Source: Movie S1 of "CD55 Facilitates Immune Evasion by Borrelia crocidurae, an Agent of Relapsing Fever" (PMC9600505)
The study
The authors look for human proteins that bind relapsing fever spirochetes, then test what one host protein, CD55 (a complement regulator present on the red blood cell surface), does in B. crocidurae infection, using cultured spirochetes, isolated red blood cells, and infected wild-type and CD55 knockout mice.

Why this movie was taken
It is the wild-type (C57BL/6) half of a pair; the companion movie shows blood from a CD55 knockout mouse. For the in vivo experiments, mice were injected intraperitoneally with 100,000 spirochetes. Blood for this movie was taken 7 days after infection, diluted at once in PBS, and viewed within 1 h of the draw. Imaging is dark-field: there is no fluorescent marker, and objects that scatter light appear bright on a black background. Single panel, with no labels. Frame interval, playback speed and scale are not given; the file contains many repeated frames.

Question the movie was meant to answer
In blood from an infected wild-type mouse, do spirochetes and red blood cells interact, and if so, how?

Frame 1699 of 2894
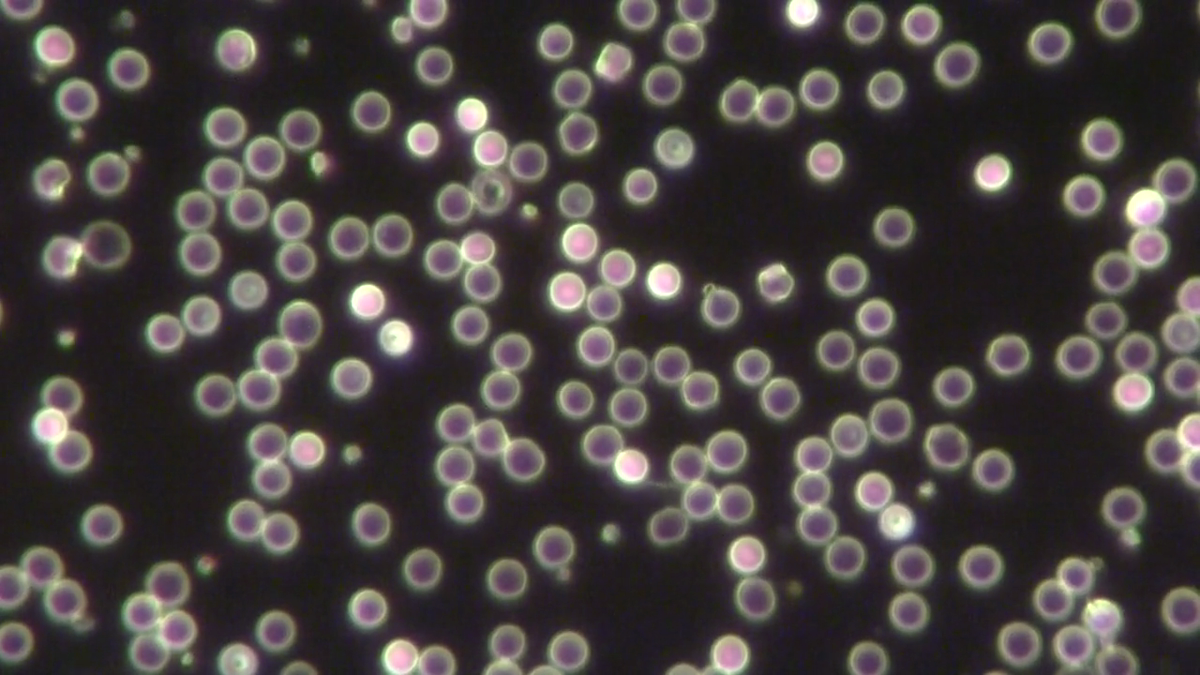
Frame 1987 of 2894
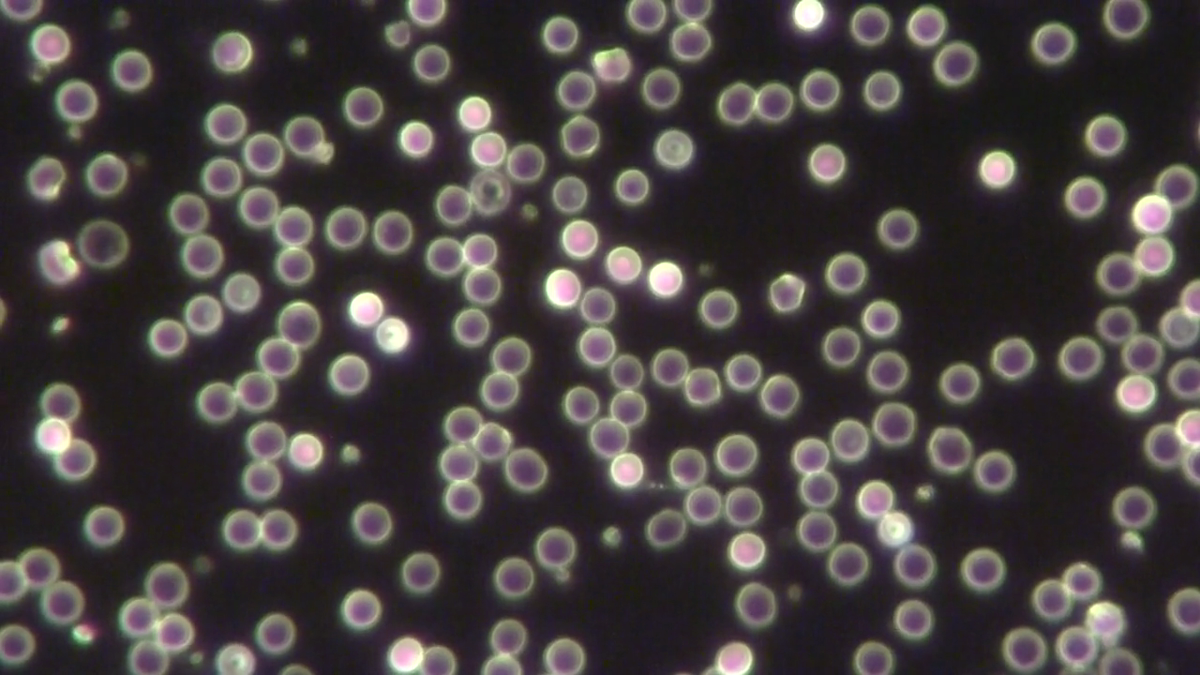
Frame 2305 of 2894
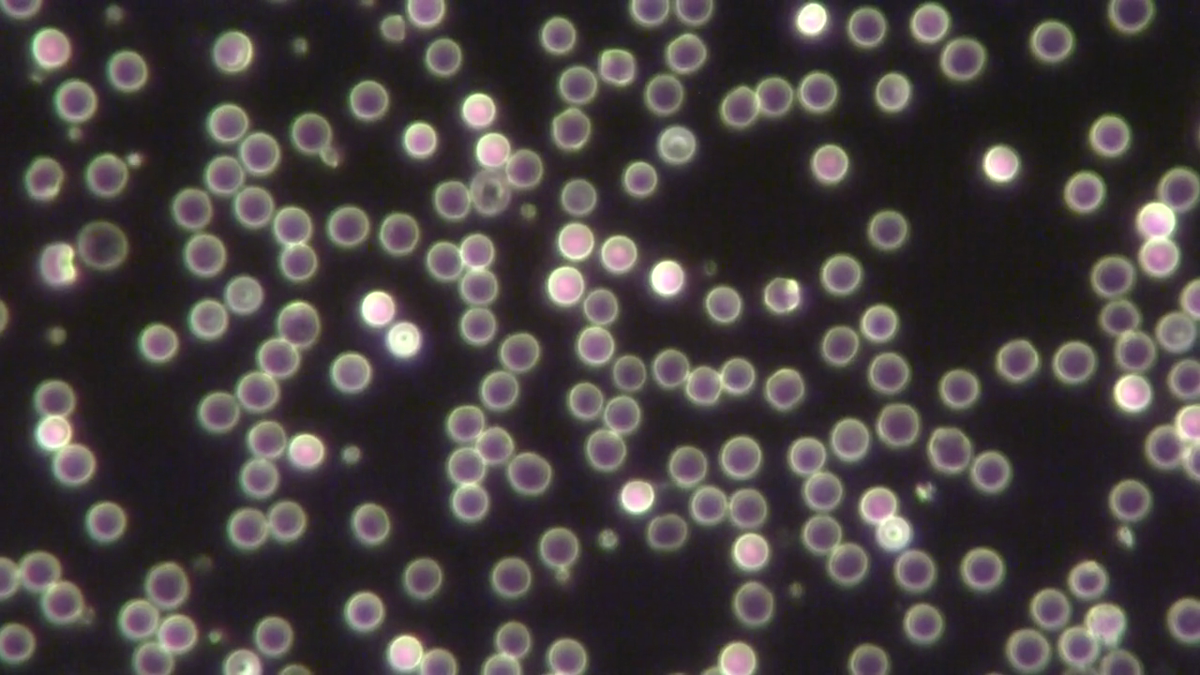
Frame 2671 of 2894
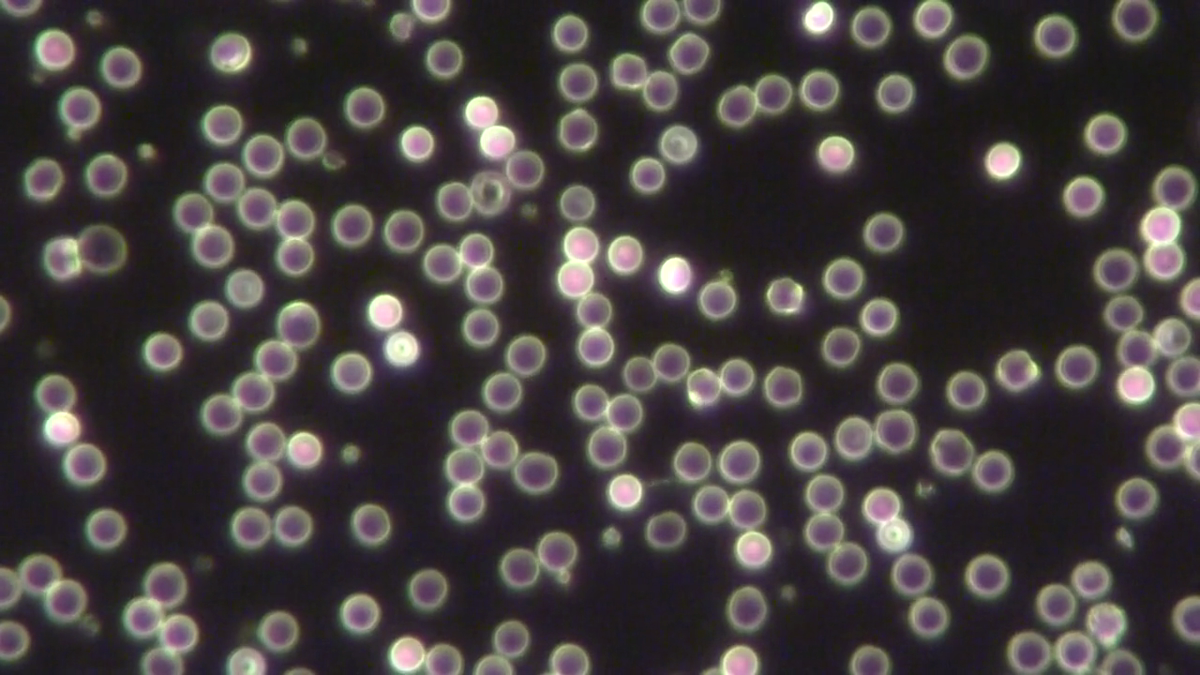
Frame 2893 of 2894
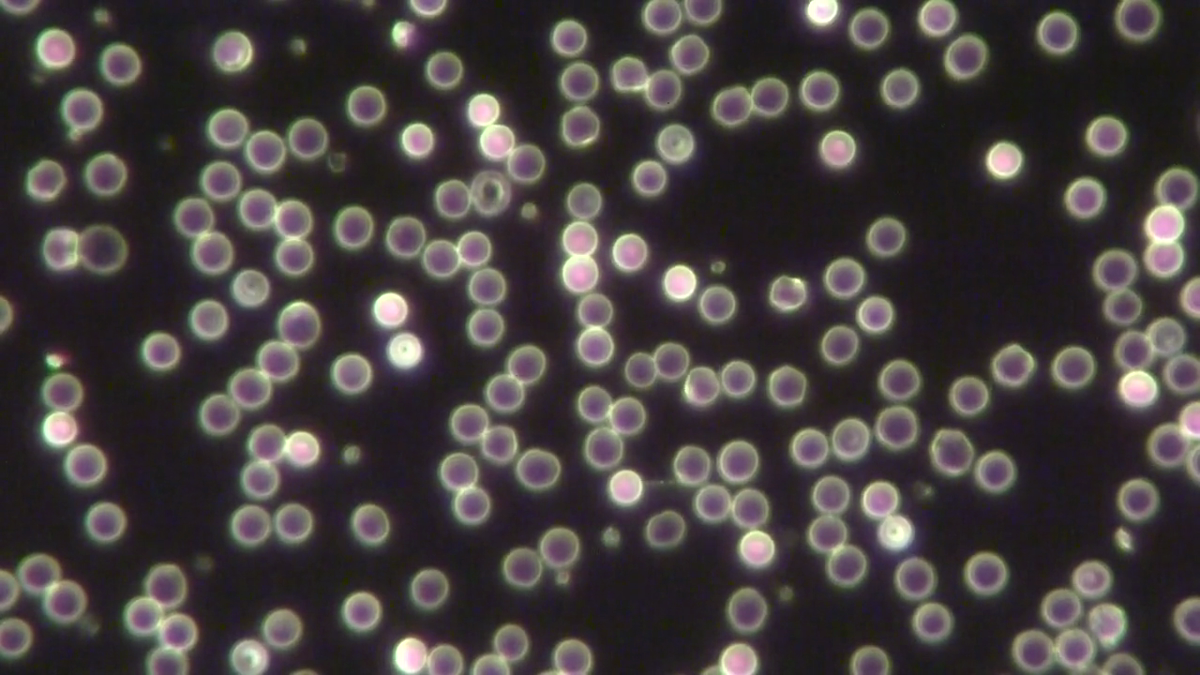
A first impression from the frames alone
The probable spirochete stays with one red cell while the other slides along it: a slippery or one-sided contact, not a tether. Seen: the thread spans the gap from start to end. Between about 1987 and 2305 the bright cell leaves its overlapped partner and moves mostly across the thread's axis. The thread stays beside the upper facing cell, and the contact shifts from the bright cell's lower rim to its upper rim. By 2671 the bright cell backs off and more thread is exposed, with no visible stretching, breakage or dragging of the facing cell. Known: B. crocidurae causes red cell rosetting in other work. Inference: firm adhesion at one part of the spirochete and weak or rolling contact elsewhere would give this, so two red cells could share a bacterium without being pulled together. The thread could instead be stuck to the glass under the cells.

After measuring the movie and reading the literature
Red cell drifts past a stationary bacterial thread
In one sequence of infected mouse blood, one bright red cell drifted most of a cell width across the end of a thread that is probably a relapsing-fever bacterium while the thread hardly moved, so that cell was not carrying the thread with it; whether the thread touches that cell, or is stuck to the opposite one, could not be shown.

Untested first: nothing here labels the thread, resolves whether it touches the bright cell, or applies flow. The one test of adhesion to the facing cell possible in the stated window came out not specific.

Relapsing-fever spirochetes such as B. crocidurae gather red cells into clumps. The question is whether one thread between two red cells holds both, one, or neither. This is one thread in one movie.

What is seen: a faint thread crosses the gap throughout, with glints that change between samples, as on a rotating helical cell; a similar thread swims in the knockout movie. Between frames 1986 and 2306 the bright cell left its overlapped neighbour and travelled 28.4 px, about 0.8 of a cell diameter, further than any of 123 other cells. The thread's part nearest to it ranged only 1.8 px in the 12 of 15 late blocks where glare allowed a fit, against 27.7 px for the cell. So in 1 of 1 event the cell did not carry the thread: not a tether. Against this, thread tilt follows the cell's height slightly (r 0.63; under 2 px in total), so faint coupling or glare bias remains possible.

What is not supported: 'sliding contact'. In 2 of 10 windows the thread's light ends about 6 px short of the rim; in 8 it merges with the cell's glare. Proximity, or passing at another depth, fits as well. 'Stays with the upper cell' is also unproven: late in the movie 20 of 122 other cells correlate with the thread as strongly, block-to-block changes barely correlate (r 0.17), and the cell rose 4.4 px while the thread changed 0.9 px.

The earlier movie leans towards attachment on that side. From 901 to 1401 the thread moved 8-9 px while none of 6 slow cells moved more than 4 px, with slope 0.93 on the facing cell. Yet 24 of 122 other cells correlate equally well. This counts against rigid gluing to glass, not against a loose or pivoting attachment.

The bright cell is the most displaced tracked cell, and only 2 of 123 move as persistently. The bacterium could be pushing it, but it was chosen because it moved, and bright cells are more mobile anyway.

The paper gives these movies one sentence and plots bulk rosettes. Lyme spirochetes with one firmer and one more mobile end are already described on vessel walls. What is left is a single ambiguous red cell example, of low interest until labelled and tested under flow.

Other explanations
1. Thread lightly stuck to, or pivoting on, glass: about 25%. For: in the stated window it is as steady as slow field cells (SD 1.14) as with U (1.45). Against: 8-9 px shift and tilt change at 901-1551, which excludes only rigid gluing throughout; the slow cells are not proven glass landmarks.
2. Real but slippery contact on B, as first read: about 20%. For: B stays near the thread's end all movie; thread light meets B's halo in 8 of 10 windows; weak tilt correlation. Against: no useful displacement of the thread; a gap in 2 of 10 windows. Passing at another depth looks the same.
3. Thread's moving end pushes B: about 10%, can overlap the others. For: B has the largest 300-frame displacement (25.9 px, next 18.9), and only 2 of 123 other cells have as high an MSD exponent. Against: chosen because it moved; one cell; bright cells are more mobile (step SD 0.59 against 0.38-0.46); nearby cells also crept down, up to 10 px.
4. Not a spirochete (fibrin, membrane strand): about 10%. No label; changing glints and the similar swimming thread in the knockout movie argue against.
5. Drift, focus or repeated frames: under 3%; common drift a few px.

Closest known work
Nearest: PMC2408724 (opened): B. burgdorferi on living mouse microvessels shows transient tethering at the tip or elsewhere, dragging, and stationary adhesions with one end usually less adherent and more mobile. Same idea of one-sided spirochete adhesion; differs in species, endothelium and flow. Left as new: at most one unlabelled red cell example, with adhesion not demonstrated.
PMC9600505 (opened, source): B. crocidurae binds and rosettes red cells, partly through CD55; bulk counts.
PMC8615063 (opened, passages): B. duttonii, B. crocidurae and B. hispanica clump red cells, citing Burman 1998 (not opened).
PMC7390862 (opened, passages): only a reference-list entry on aggregation and microemboli.
PMC7419657 (search opening only, not opened): Leptospira crawl on kidney cells.

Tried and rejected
Frame-by-frame correlation of thread with cells: all near zero (largest 0.17 whole movie; 0.32 with B after 1986), uninformative at about 1 px fit noise and with B's halo. Small glass-bound specks: detector found none, so slow cells were a weak reference. Polar halo subtraction: unreadable. Mirror subtraction for the thread's end: usable in only 2 of 10 windows. Travelling wave in kymographs: no clear track at 5-frame sampling. First left-end fit: failed at B's rim, replaced by a fit that drops blocks within 23 px of B's centre. Cell comparisons first used 126 tracked seeds; after removing duplicates and B, 123 cells.

